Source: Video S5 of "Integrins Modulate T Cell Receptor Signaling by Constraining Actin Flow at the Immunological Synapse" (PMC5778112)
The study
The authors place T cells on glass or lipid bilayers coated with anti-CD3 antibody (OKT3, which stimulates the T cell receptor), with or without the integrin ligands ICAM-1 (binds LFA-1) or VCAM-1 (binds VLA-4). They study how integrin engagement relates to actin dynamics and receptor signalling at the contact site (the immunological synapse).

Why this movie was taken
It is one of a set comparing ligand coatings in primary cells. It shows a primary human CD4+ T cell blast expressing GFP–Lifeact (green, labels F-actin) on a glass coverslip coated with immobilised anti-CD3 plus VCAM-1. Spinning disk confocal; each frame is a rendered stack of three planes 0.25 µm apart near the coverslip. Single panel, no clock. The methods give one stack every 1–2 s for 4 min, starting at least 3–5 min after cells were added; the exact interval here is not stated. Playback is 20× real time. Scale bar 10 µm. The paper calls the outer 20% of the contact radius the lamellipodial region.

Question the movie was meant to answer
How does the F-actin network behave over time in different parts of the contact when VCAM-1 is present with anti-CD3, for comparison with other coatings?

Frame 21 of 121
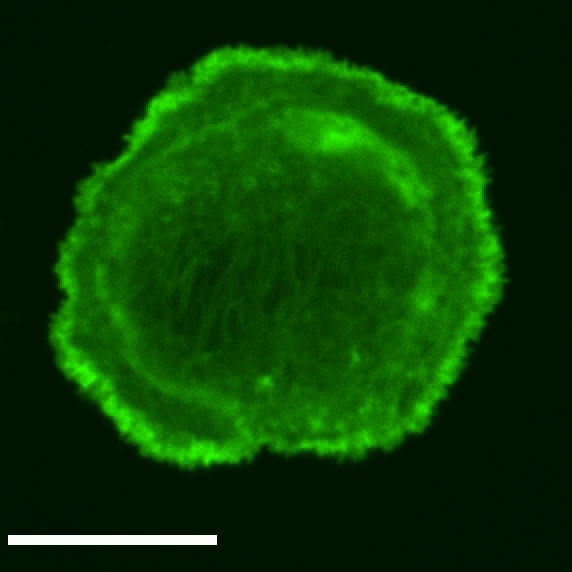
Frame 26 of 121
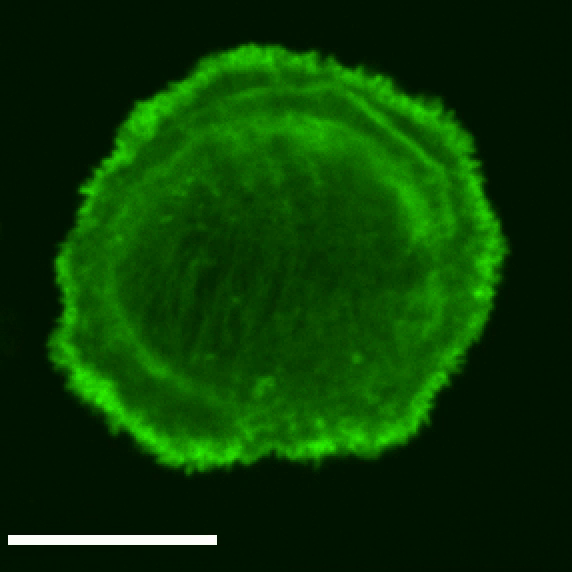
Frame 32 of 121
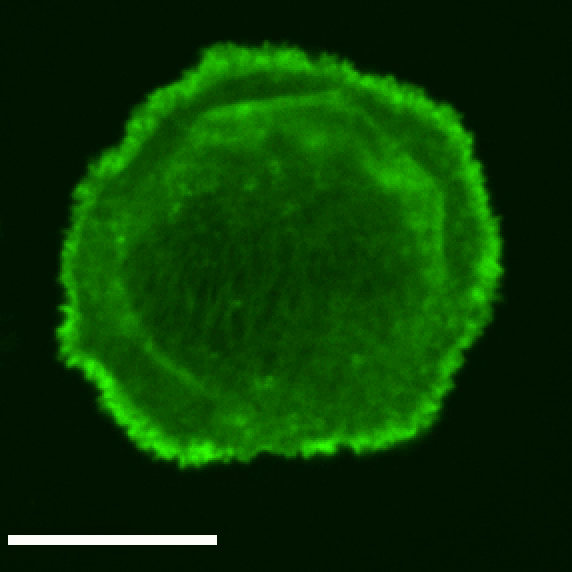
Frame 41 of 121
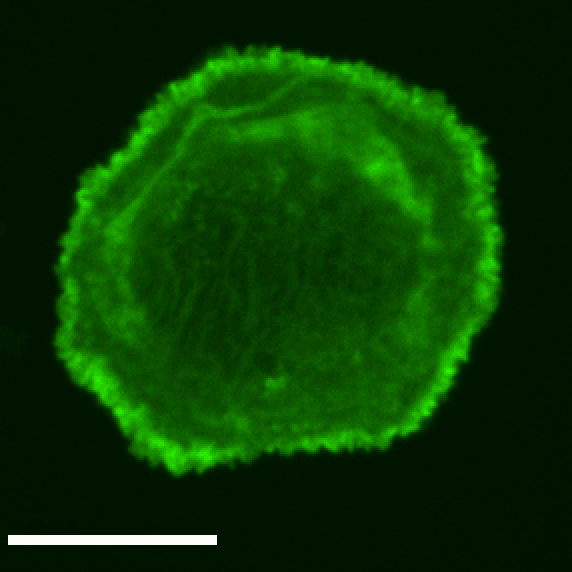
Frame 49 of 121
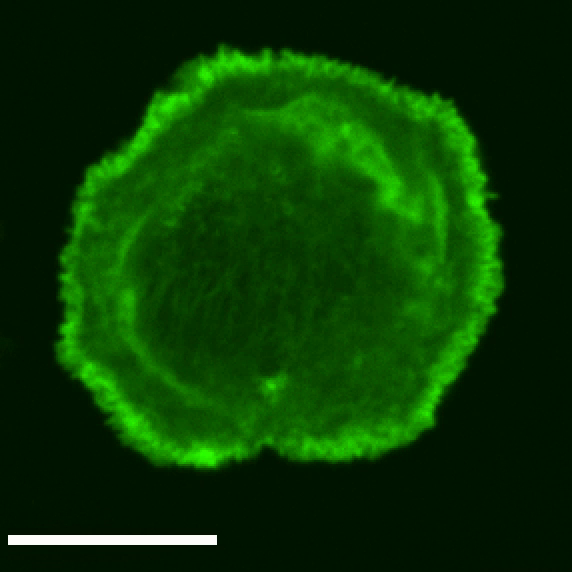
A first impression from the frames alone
Successive arcs become polygonal, with sharp corners recurring around the same shoulder of the cell. Seen: arcs are often straight segments meeting at sharp vertices (frames 26-35, 53-62, 73-79, 86-91, 96-103), and several generations develop a corner in the top to upper-right part of the contact. Established: a uniformly tensed, freely sliding bundle should be smoothly curved, so straight segments with corners imply concentrated forces or crosslinks. Inference: discrete drag points, possibly integrin clutches or bundle crossings, may hold the arc and persist from one generation to the next. This would show VLA-4 engagement as point-like resistance, not only as slower average flow.

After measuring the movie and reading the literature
Sharp-cornered actin arcs in one T cell
In one T cell on stimulating antibody plus VCAM-1, all five arc generations traced had straight sides and at least one sharp corner, but the corners did not return to the same places more than chance would give, and whether the cell edge, merging arcs or adhesion makes them is untested.

The cause of these corners cannot be tested in this movie: it has one cell, one actin channel, and no marker or blockade of the integrin. What can be said is mostly about shape.

Thin actin arcs detach from the bright rim and travel inward one after another. All five generations traced have straight stretches and at least one corner, of about 27 to 63 degrees. Smooth arcs injected at matching contrast were never traced with a corner above 30 degrees (0 of 30), but dimmer ones often were (27% and 83%), so the sharp corners on bright arcs are real and the mildest are doubtful.

The first reader also saw corners returning to the same shoulder. Three of five generations do have one at 54-72 degrees, but the eight corners listed are no closer between generations than chance (P=0.77). I traced only the upper arcs and the sample is small, so this is absence of support, not proof against.

Two ordinary sources are my best guess, at about one half. Merging is seen: in two of five generations the corner sits where a new arc joins an older one (frames 60-66 and 91-99). The edge may contribute: the outline has standing corners, and shrinking it inward gives a similar bend near the vertex in six of eight frames, or five of seven corners. That match is weak. The shrunken outline has many corners, no chance level was computed, and corners as a group are not nearer outline corners than random (P=0.75).

The speeds are split. Of four corners tracked, one moves with its flanks, one faster, and two lag; one arc end hardly moves for seven frames. The lagging corners are what drag at a point would give, and also lie at junctions. One lag shrinks, from about half to about a third, when the last position is dropped. A moving or brief clutch therefore stays possible, at about a quarter; anchors fixed across generations are unlikely.

None of the five other movies shows a comparable series by eye, but each is one cell with a different coating or cell type, and corners were not traced in them. The paper's passages and Figures 1, 3, 5 and 6 report flow rates, patterned drag and adhesion proteins, not arc shape. Concentric and disorganised arcs in T cells and arc fusion into straight bundles in other cells are known. Imaging talin with actin in many cells, with and without VLA-4 block, would decide.

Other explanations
1) Point-like clutch drag that is transient or travels with the arc: about 0.27. For: 2 of 4 tracked corners lag, and the f55-61 left end is nearly stationary; the paper stains talin and vinculin spots on uniform VCAM-1 (Fig. 6A) and measures slower flow nearer VCAM-1 bars (Fig. 3G). Against: both lagging corners sit at bundle junctions, and the Fig. 6A spots are numerous round the rim. No adhesion marker here, so untested.
2) Fixed anchors persisting between generations: about 0.08. For: 3 of 5 generations have a corner at 54-72 deg. Against: recurrence not beyond chance (P=0.77, low power), and all tracked corners move.
3) Membrane fold or dorsal ruffle in the three-plane rendering: about 0.08; not testable from a rendered stack.
4) Tracing or display artefact: about 0.07, mainly for the marginal 27-30 deg corners.

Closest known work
Nearest opened: PMC5560663 (passages read), concentric myosin-2-decorated actin arcs in mouse T cells, organised with strong ligand, disorganised or entangled with weak ligand. Same: arc class and variable order. Differs: scores anisotropy, CD80 on glass, no VCAM-1. 
PMC4714978 (passages read): in U2OS cells transverse arcs fuse during inward flow, often starting at connection points with dorsal fibres, giving straight bundles that pull on end adhesions. Same: fusion and straightening. Differs: cell type, visible adhesions and dorsal fibres.
PMC9142150 (passages read): LFA-1/ICAM-1 promotes actomyosin arcs in B cells; different cell and integrin.
PMC2912367 (passages read): actin flow slows near confined TCR clusters and recovers; local drag, but TCR and engineered barriers.
Abstracts only: PMC8391736 (invaginated arcs on micropatterns, U2OS); PMC12936205 (actin waves at the synapse).
Left as new: only the description of angular, merging arcs in one human T cell on anti-CD3 plus VCAM-1.

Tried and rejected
Recurrence of corner angles: P=0.77, 8 corners, low power; closeness to outline corners: P=0.75, which goes against the edge account as a general rule. The shrunken-outline match has no chance control and is not counted as a test passed. A tangential/radial ridge ratio (main 1.48, S9 1.42, S2 1.20, S7 1.06, S6 0.87, S4 0.65) follows arcs rather than corners and is confounded by cell and probe. Strand-hopping traces (f43, mid-arc f73-77, f90-91) and the lower-flank track of f86-93 are not relied on. Not run: corner tracing in the other movies, and error estimates on the speeds.

